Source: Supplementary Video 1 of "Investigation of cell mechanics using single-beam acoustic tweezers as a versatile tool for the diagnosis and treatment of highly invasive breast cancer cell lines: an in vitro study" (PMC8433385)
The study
The authors use a focused 50 MHz ultrasound beam (single-beam acoustic tweezers, SBAT) on single human breast cancer cells and agarose hydrogel spheres, to ask whether cell mechanics can be measured without contact or labels.

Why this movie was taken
It is the basic demonstration of the beam acting on one cell. An unlabelled MDA-MB-231 cell (printed in the frames as "MBA-MD-231"), detached with trypsin-EDTA and suspended close to the bottom of the dish, is filmed on an inverted microscope in transmitted light; there is no fluorescent marker. Single panel. Printed OFF and ON give the ultrasound state; a drawn white circle marks the "Trapping zone"; a double-headed arrow and the words "Increasing acoustic pressure" are also overlays. Input was 0 to about 20 V peak to peak, 500 cycles per burst, 1 kHz pulse repetition. Stated total duration is 30 s; no clock or scale bar is seen in the first and last frames. Cells in the study average about 20 µm across.

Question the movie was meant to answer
Does the ultrasound beam affect the position or outline of a single suspended cell, and does any effect depend on acoustic pressure?

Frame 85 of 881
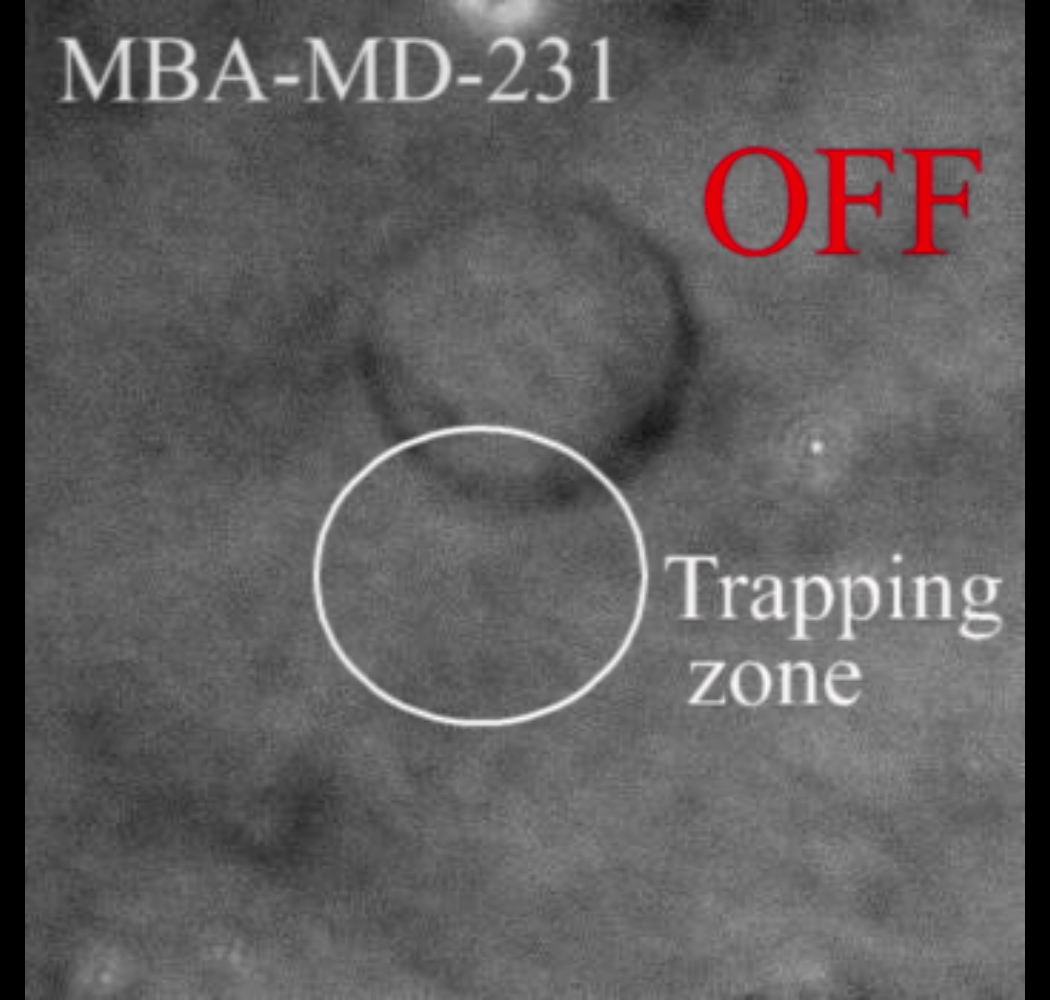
A single MDA-MB-231 cell, from an invasive breast cancer line, sits in suspension with the ultrasound off, as a rounded body only partly overlapping the marked trapping zone. Trypsin cuts the proteins that anchor such cells to the dish and to each other. Without those anchors, the contractile actomyosin cortex under the membrane typically pulls a spread cell into a near-sphere, and this cell's smooth, nearly circular outline, with no visible protrusions, fits that state. The cortex, the rest of the cytoskeleton, the viscous cytoplasm and the stiffer nucleus together determine how far the cell yields to an outside force.

The experiment will apply such a force without contact. Focused ultrasound scatters from the cell because its density and compressibility differ from the medium's, and the resulting radiation force can draw a cell toward the beam axis and, if strong enough, may squeeze it. Displacement would show that the beam can hold the cell; a change in outline with pressure would report its deformability.

For now this is the unforced baseline: most of the cell lies outside the zone. Its unlabelled edge is visible through refraction, so the rim's uneven darkness cannot be read as cortex thickness, and the nucleus cannot be distinguished.

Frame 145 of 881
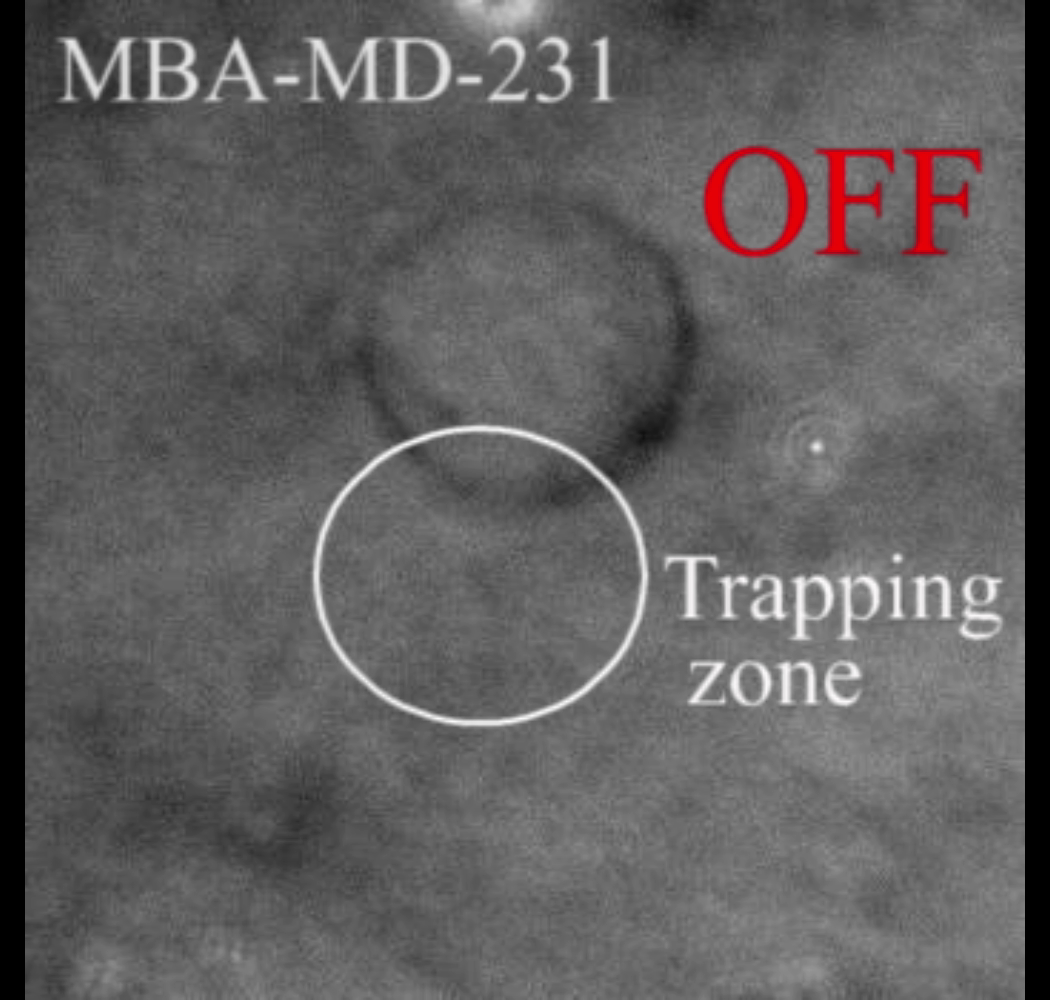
The cell stays in its unforced state: over about two seconds with the ultrasound off, it neither drifts toward the trapping zone nor changes its rounded outline. This makes background flow an unlikely cause of any prompt movement once the beam comes on. Thermal motion should also be small, since a body about 20 µm across in water-like medium would be expected to diffuse only a few tenths of a micrometre in this time. Staying still does not prove the cell is free, as it could be resting on the dish or weakly stuck to it; only its response to force can tell.

The outline shows no visible blebs, the bulges that form where membrane detaches from the cortex, so cortical tension and internal pressure are probably close to balanced on this timescale. The slight changes in rim darkness come and go without the boundary moving, so they do not indicate cortical remodelling.

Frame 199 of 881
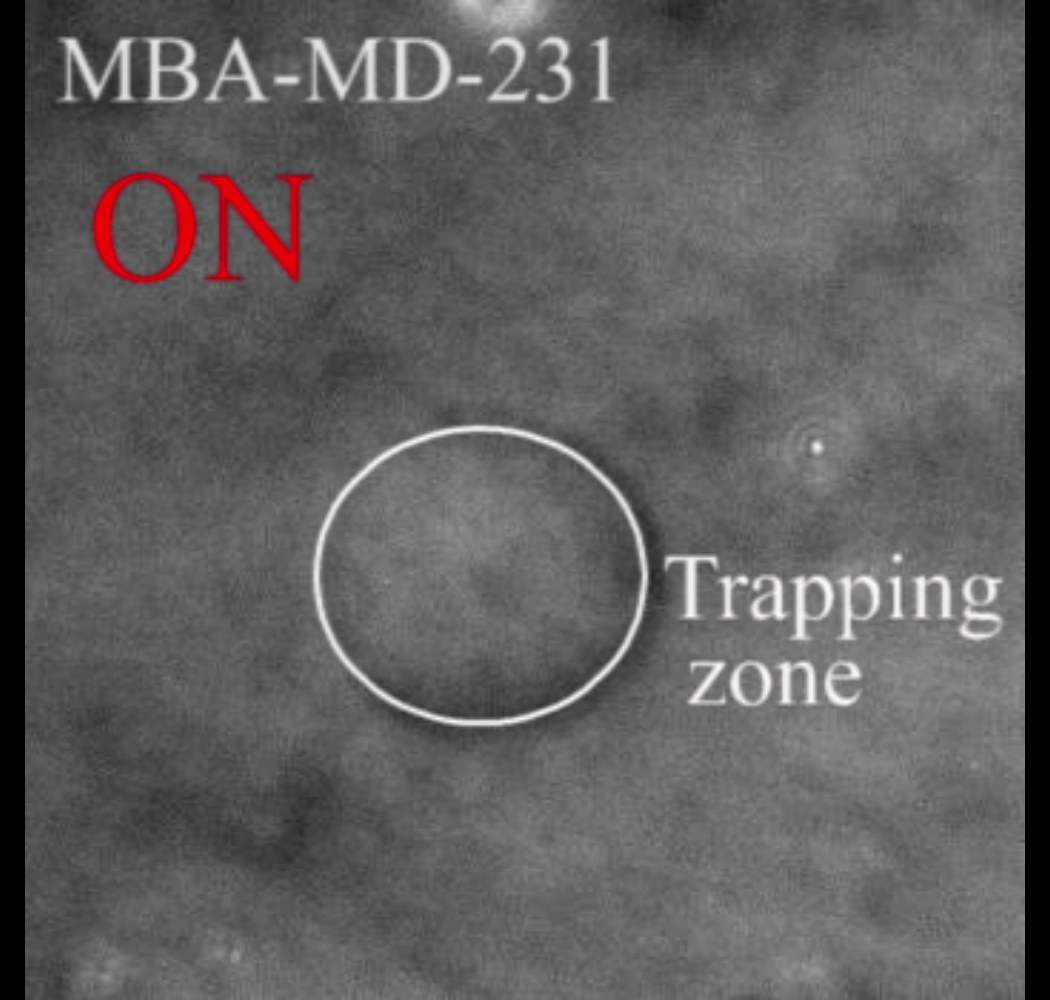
The beam has brought the cell into the trapping zone, the first visible response to force. Its centre now lies about seven-tenths of a cell diameter from the resting place, roughly 14 µm for a 20 µm cell, and the cell nearly fills the zone. The journey itself is not shown: the film repeats one still of the resting cell through the switch to ON and then cuts to the trapped cell, so neither the delay nor the speed of capture can be read.

Cells of this kind crawl at typically about a micrometre per minute and would need many minutes to cover that distance, so the cell was almost certainly passive cargo. Firm integrin-based attachments would have resisted that, so it was at most weakly held. Ultrasound-driven streaming could contribute, but arrival centred on the zone favours radiation force toward the beam axis.

The cell shows no clear squeezing: it still looks slightly wider than long, as it did at rest, although the drawn circle hides much of the rim. Its fainter rim and brighter interior may reflect a shift in height relative to focus.

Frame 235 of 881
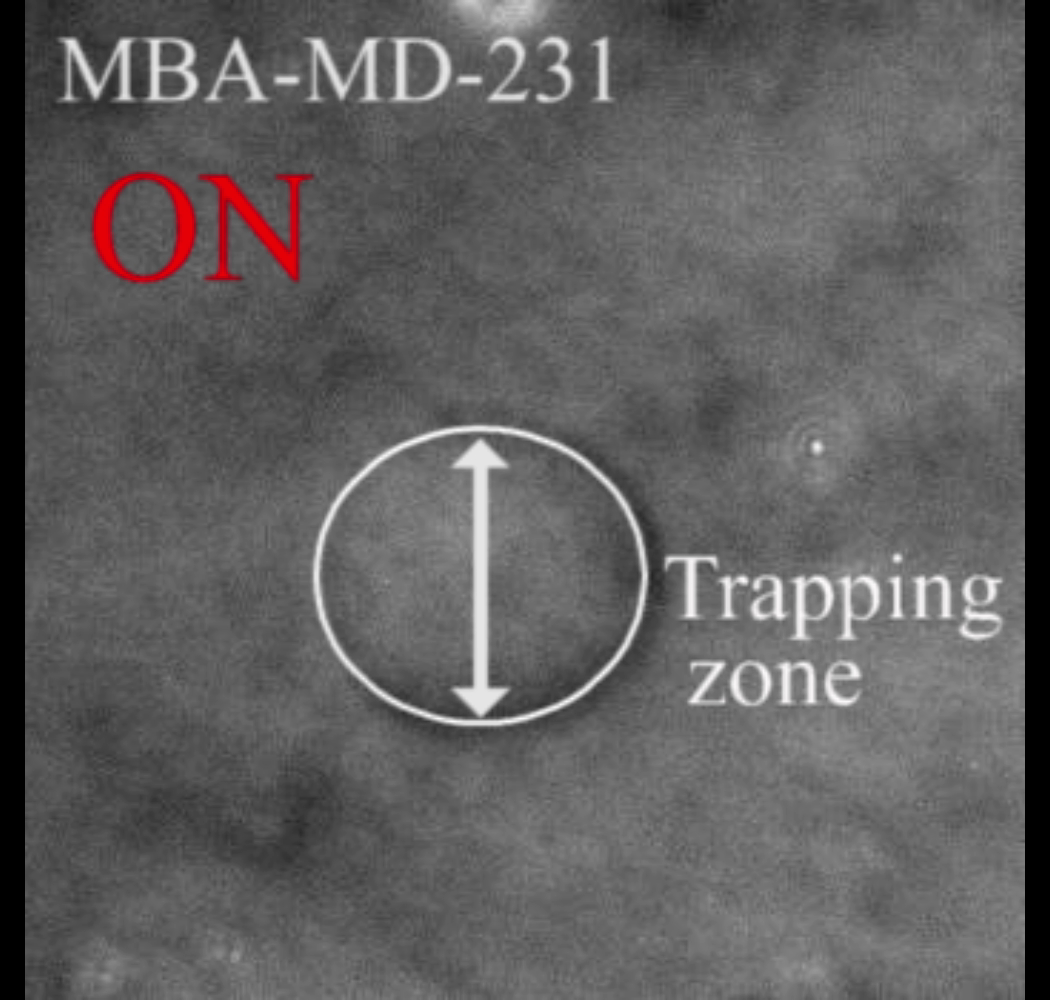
The cell still sits in the trapping zone, but these 1.2 s add no new evidence about how firmly it is held, because the film repeats a single picture of the trapped cell throughout. Its steadiness therefore cannot show that the sideways forces balance, nor that the cortex and cytoplasm resist slow creep.

What a trap should do is clear enough. A body this small in watery medium has almost no inertia, so it would stop wherever the net sideways force vanishes, as expected at the beam axis, while steady one-way streaming would keep pushing it along. In other work, suspended cells under sustained load often keep yielding for seconds. Testing either point needs new images of the cell under the beam.

The single picture does show a rounded cell with no visible bleb outside the drawn circle. The new double-headed arrow spans the height of that circle, so it records the authors' starting length along one axis; it is not itself evidence of stretching.

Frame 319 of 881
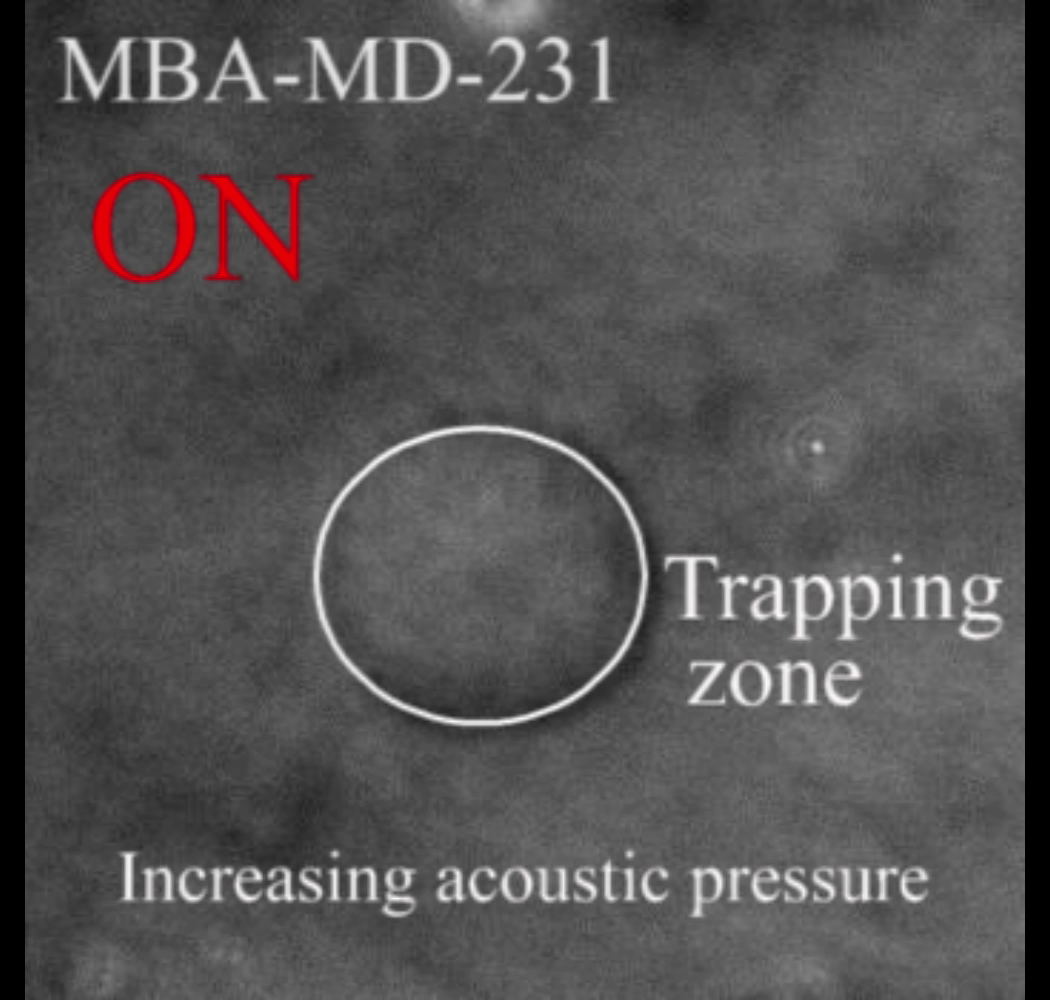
The cell is still trapped and has much the same rounded, slightly wide shape at the end of this interval, when the film at last shows a new picture of it under the pressure-increase label. Before that the same still is repeated, so the time that really passed between the two pictures is unknown. This is nevertheless the first evidence that the trap keeps hold of the cell: a second moment finds it in the zone, with any extra force so far balanced sideways and resisted by the cell. Radiation force grows roughly with the square of acoustic pressure, so early steps of a ramp may add little, and the frames do not give the pressure reached.

The resistance probably comes mostly from the cortex. In other suspended cells, cortical tensions of about 0.1 to 1 mN/m would, at a 10 µm radius, balance roughly 20 to 200 Pa of internal pressure, and uneven loads well below that should barely change the outline.

The shadow just inside the lower edge looks slightly broader in the new picture. The whole field is also dimmer, and a small change in height could do the same, so deformation is not established. No blebs are visible.

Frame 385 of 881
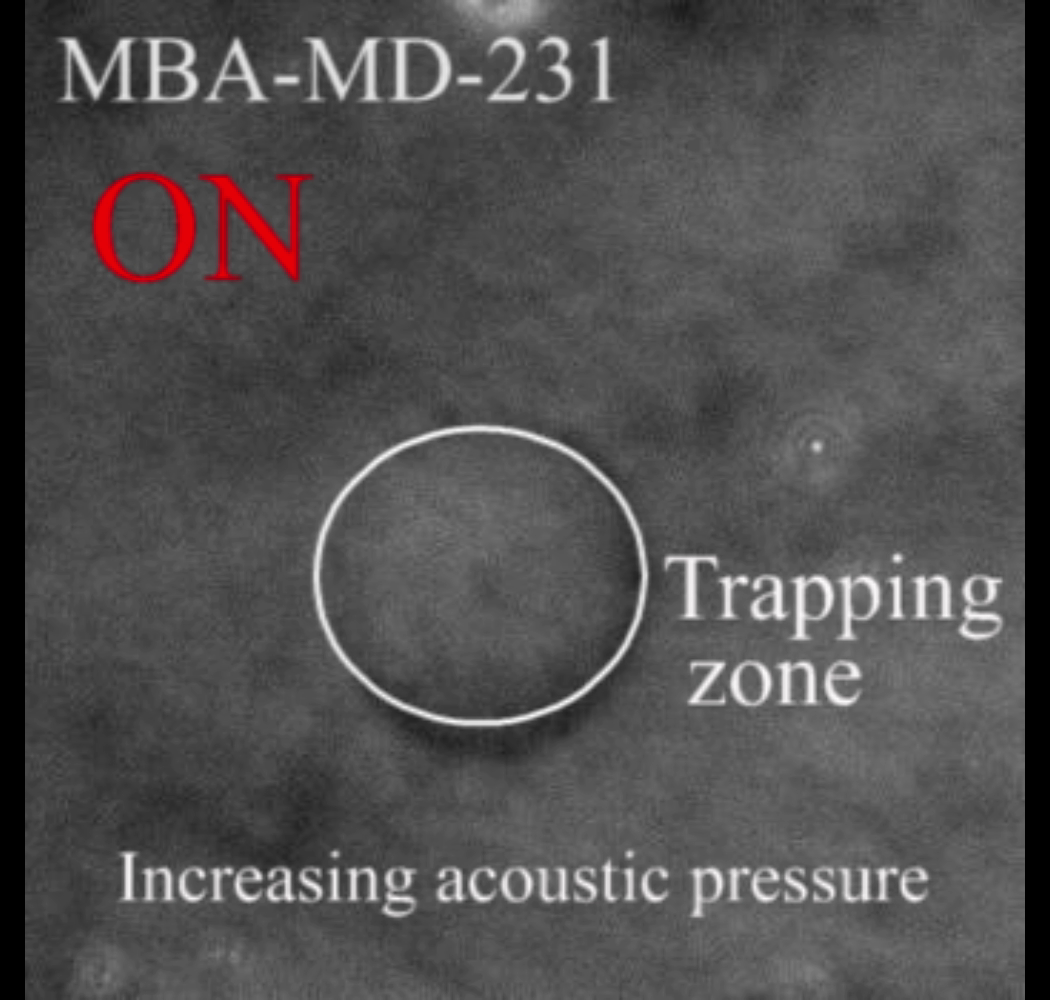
The trapped cell changes shape under the pressure-increase label: over a little under one second it lengthens along the axis of the authors' earlier arrow and narrows across it, then holds that shape for more than a second. Its lower margin moves outward by about 6% of the diameter, 1.2 µm if the cell is 20 µm, and its lower-right margin retreats by about 2–3%, while the upper-right margin ends where it began. Re-centring alone would have carried all these edges together. Comparing whole outlines gives a gain of roughly 5% in length and a similar loss in width, although the upper edge is faint and the drawn circle hides part of the rim.

A cortex that stretches along one axis and gives way along the other would do this. In related work MDA-MB-231 cells, with a stiffness of about 500–750 Pa, were deformed by a similar trap (PMC4897707), so a strain of this size would need an uneven stress of perhaps a few tens of pascals. That work proposed squeezing along the beam, which should widen the cell in every direction; here one axis shrinks, so an uneven sideways force fits better. A slightly oval cell turning in the trap could look the same.

The plateau argues against large, continuing viscous creep. No blebs are visible.

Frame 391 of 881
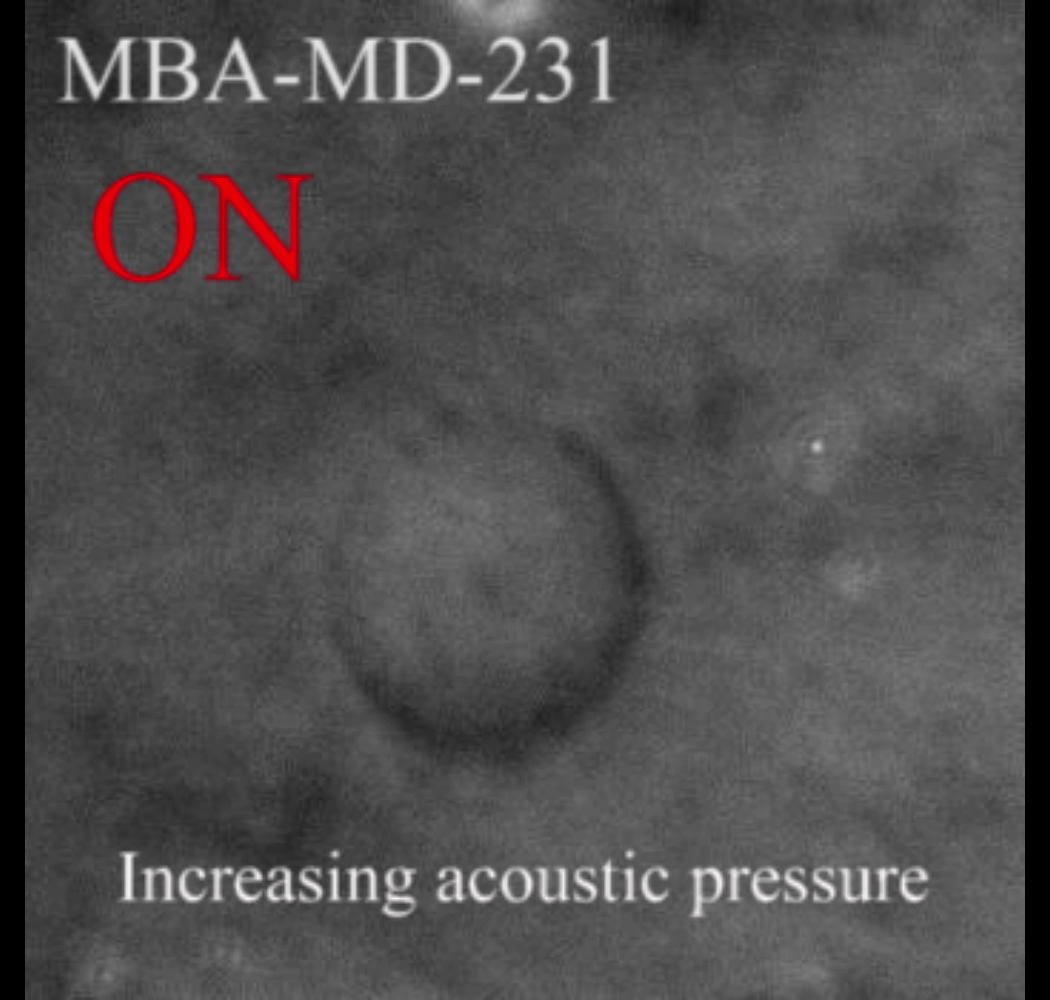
The trapped cell neither moves nor reshapes detectably over this roughly 0.2 s. The drawn circle has gone, which exposes the outline it was hiding: a continuous, smoothly curved lower and right margin, still without visible blebs or a sharp indentation. The cortex therefore probably remains attached to the membrane and is carrying the acoustic load without local failure, at least along the edge that can be traced.

The exposed outline supports the shape change just seen. The cell is now slightly longer than wide, by about 6% as far as the faint upper edge allows, whereas at rest it was about a tenth wider than long. The faint left margin lies slightly inside where the circle was and the lower margin lies beyond it, as expected if the cell narrowed across and lengthened along the other axis. An oval cell that has rotated in the trap would give the same outline, so elastic stretching of the cortex is likely but not certain.

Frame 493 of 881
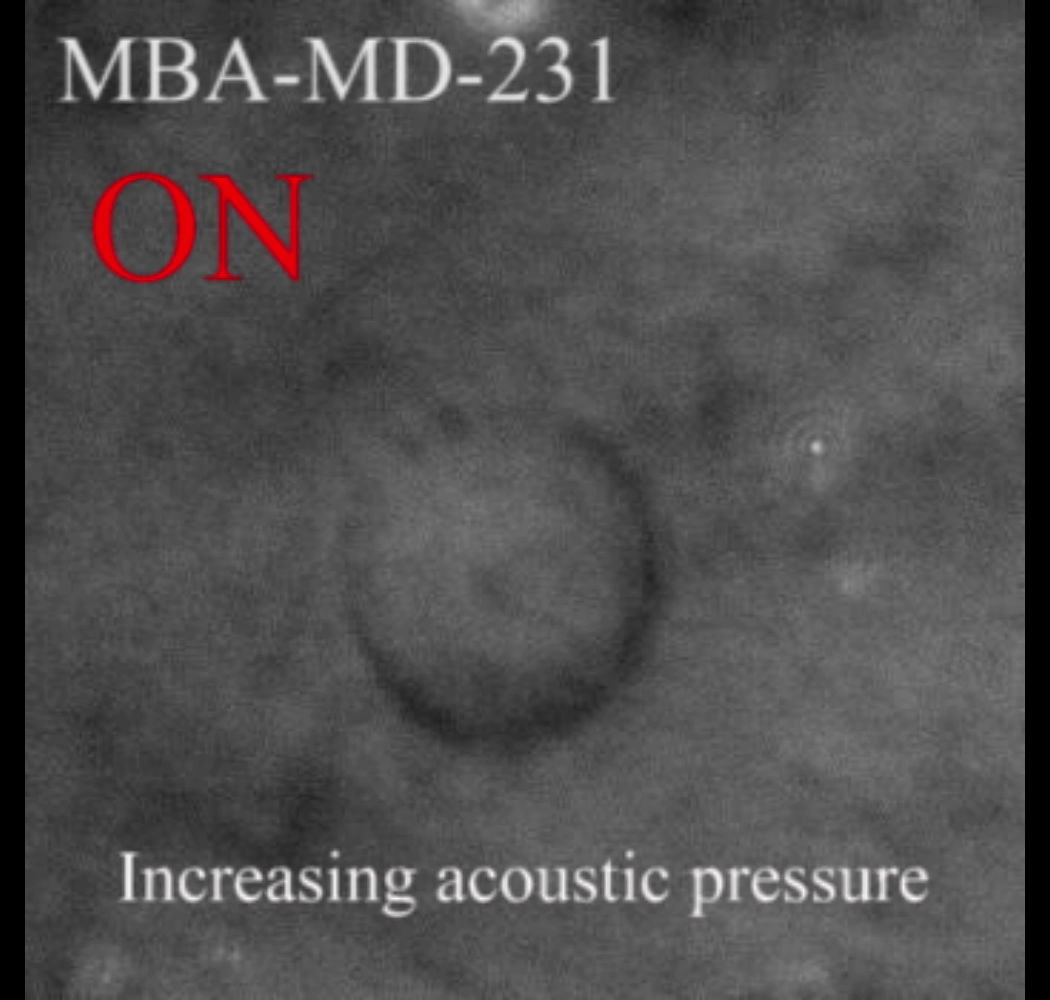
The beam carries the trapped cell across the field without stretching it further. After resting for nearly a second and a half, the cell moves steadily toward the side where the speck lies for about two seconds: its lower-left margin retreats while its right and upper-right margins advance together, by about 6% of the diameter, a little over 1 µm for a 20 µm cell. The speck stays put. Flattening would push opposite margins apart; here the cell's width changes by no more than about 1%, so the slightly lengthened shape reached earlier is simply transported.

Diffusion would typically move such a cell only about 0.3 µm in two seconds, if playback runs in real time. Yet a speed near 0.6 µm/s needs only about a tenth of a piconewton against free-fluid drag, so a slight change in the trap's balance, weak streaming or a small movement of the transducer could cause it.

The cortex still shows no blebs or local collapse along its visible edge. The dark spot inside the outline does not follow the cell, so it is probably background rather than the nucleus.

